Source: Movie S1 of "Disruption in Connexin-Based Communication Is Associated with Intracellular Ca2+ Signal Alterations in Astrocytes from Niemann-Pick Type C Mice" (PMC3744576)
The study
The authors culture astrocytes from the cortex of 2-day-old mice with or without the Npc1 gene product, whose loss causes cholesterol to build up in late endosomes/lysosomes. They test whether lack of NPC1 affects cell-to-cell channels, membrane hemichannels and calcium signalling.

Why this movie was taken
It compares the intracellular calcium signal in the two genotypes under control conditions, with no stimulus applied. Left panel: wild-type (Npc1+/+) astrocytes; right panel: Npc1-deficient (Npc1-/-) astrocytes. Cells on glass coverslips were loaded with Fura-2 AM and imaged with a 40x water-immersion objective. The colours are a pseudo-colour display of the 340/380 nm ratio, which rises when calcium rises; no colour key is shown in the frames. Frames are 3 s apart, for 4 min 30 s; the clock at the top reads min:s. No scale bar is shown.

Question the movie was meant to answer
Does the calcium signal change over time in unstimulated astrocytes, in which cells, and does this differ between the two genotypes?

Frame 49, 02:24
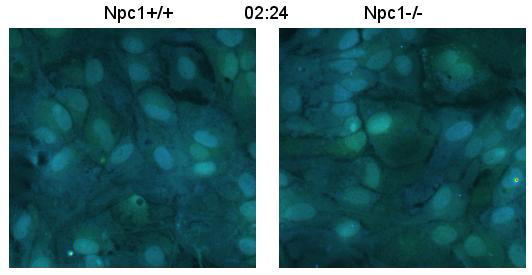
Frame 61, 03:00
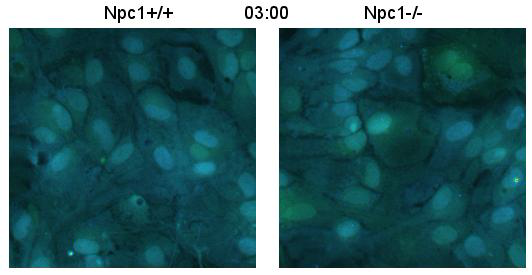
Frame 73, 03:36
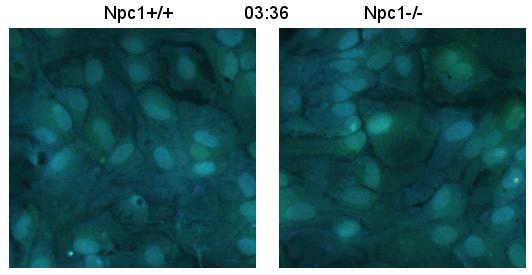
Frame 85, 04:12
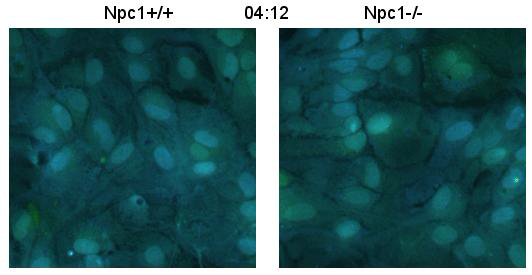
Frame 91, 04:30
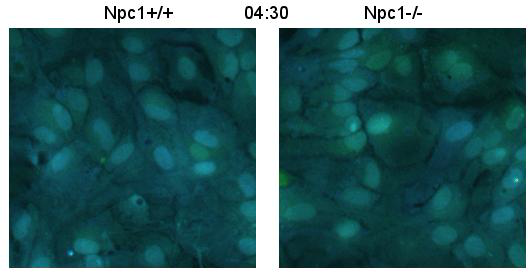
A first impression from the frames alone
Calcium rises in neighbouring cells one after another in the last 18 s, and a silent column of cells joins at the very end. The neighbour rises by 04:12, the small upper cell follows from about 04:15, and column cells that were low at 04:21 are visibly raised at 04:30. No other part of the movie shows contacting cells recruited in sequence. It may be the start of a slow intercellular wave cut off by the end of the recording. IP3 through gap junctions or released ATP would be candidates, and both are what the study tests.

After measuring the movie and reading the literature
Silent cells light up as recording ends
In the last seconds of one movie, five of eight neighbouring, previously quiet Npc1-deficient astrocytes begin a calcium rise, but it does not spread in order of contact from the first two responders, and because the paper shows the same field later receiving ATP, it is not certain that the event was unstimulated.

Why these cells rise cannot be settled from this movie: it stops one to three frames into the event, there is one field, no repeat and no blocker.

What is seen is modest. Five of eight nuclei in the packed column of mutant cells, quiet for about 88 frames, rise in the last three frames by more than twice their own earlier maximum; C4, C7 and C8 do not. Just before, neighbour A starts (20% of its rise at frame 84.2) and small cell B follows 1.4 frames later. Four distant or silent cells and the wild-type panel do not step, so a display shift is unlikely, although C1 and the top cell rest largely on the final frame.

The contact-wave reading is not supported. B is on its fourth cycle. The column starts around C5/C6, not nearest B; C4 stays flat, the gap between B and C5 is quiet, and onset does not increase with distance from B (rho -0.51 or +0.18 depending on the rule). A falling rise with distance across all mutant cells (rho -0.52) does favour proximity, but it vanishes within the left patch.

Nor is the end exceptional. Up to five cells, all repeat oscillators, fired together at frames 28-31. A uniform two-frame rule gives 71 of 457 silent tiles newly active at the end and 85 of 575 at frames 26-36, correcting my earlier count of 122.

The paper adds a caution. Fig. S1C,D shows these same fields, with 300 uM ATP marked from 5 min. Peaks in Fig. 4C match the movie if plot time runs 1.3 times faster, so the plot ends near frame 80 and omits the event. The last frames could therefore fall around ATP addition. But the same map places the movie's end after ATP peaks that the movie does not show, wild type has no excess recruitment, and the column cells brightest under ATP are the flattest here. I hold ATP arrival at about 35%, level with a chance cluster of the spontaneous oscillations the paper reports.

I found no discussion of this moment in the passages read. Spontaneous events spreading over neighbouring astrocytes are known (PMC8239356); what remains new is one truncated, unordered example in an Npc1-/- field. The practical message is to check the original time stamps and the time of ATP addition before counting roughly the last ten frames as unstimulated. Raw ratios beyond frame 91, or longer ATP-free recordings with apyrase, MRS2179 or gap-junction block, would decide it.

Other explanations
(1) Uncoordinated spontaneous oscillations with a late cluster, about 35%. For: B and the right-edge cell keep their cycles; a multi-cell burst of similar tile count occurred at f26-36. Against: five column cells quiet for about 88 frames rise within three.
(2) Spontaneous regional paracrine event (hemichannel ATP, P2Y1), about 18%. For: the paper shows oscillations need Cx43 hemichannels and P2Y1; separate foci. Against: no source, n = 1, onset only, no blocker.
(3) Slow contact or gap-junction wave from A and B (the reader's reading), about 8%. For: A before B by 4-6 s. Against: no outward order, quiet gap, C4 flat; the paper reports reduced coupling in these cells.
(4) Display, codec or drift artefact, about 3%. Against: local, absent in control cells and wild type, begins before f91 in C5/C6. Codec steps do occur elsewhere (wild-type f28), and C1 and the top cell depend on one frame.

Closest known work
Nearest: PMC8239356 (opened, passages): in unstimulated primary astrocyte cultures, spontaneous calcium events spread over adjacent cells and depend on gap junctions and hemichannels. Same: spontaneous multi-cell events in astrocyte sheets. Differs: not Npc1, spread was analysed. What is left as new here is only one late, unordered, cut-off rise in one Npc1-/- field, possibly not unstimulated.
PMC3744576 (opened; source): same cells, per-cell oscillations and ATP responses, no sequence.
PMC9247335 (opened, passages): spontaneous avalanches in hNT astrocytes with propagating fronts.
PMC3706728 (opened, passages): model waves 1.8-5.1 um/s, citing 4.5-8 um/s with glutamate or amyloid-beta.
PMC5640625 (opened, passages): mechanically evoked waves, about 23 and 9 um/s.
PMC10750190 (opened, passages): spontaneous waves in kidney epithelium.
PMC4060415 (opened, passages): review.

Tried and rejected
Last-frame codec or brightness step: not supported. Sheet drift: slow, smaller than the column rise. My own first tile count overstated the late recruitment because f91 needed one frame and others two; corrected in a check, where f26-36 is as large. Recruitment of silent cells in both panels at a common stimulus: rejected, wild type not above its earlier windows. Distance-ordered front: over all mutant cells, rise versus distance rho -0.52, p 0.003, which favours proximity, but it only separates the left patch from the rest; within left cells -0.16, p 0.62, and onset order is not outward. Earlier A-B correlation r = 0.52 over f1-80, slope 0.10: weak coupling or colour bleed, not separable. Exact alignment with Fig. S1: not obtained, overshoots by about 10-30 s.

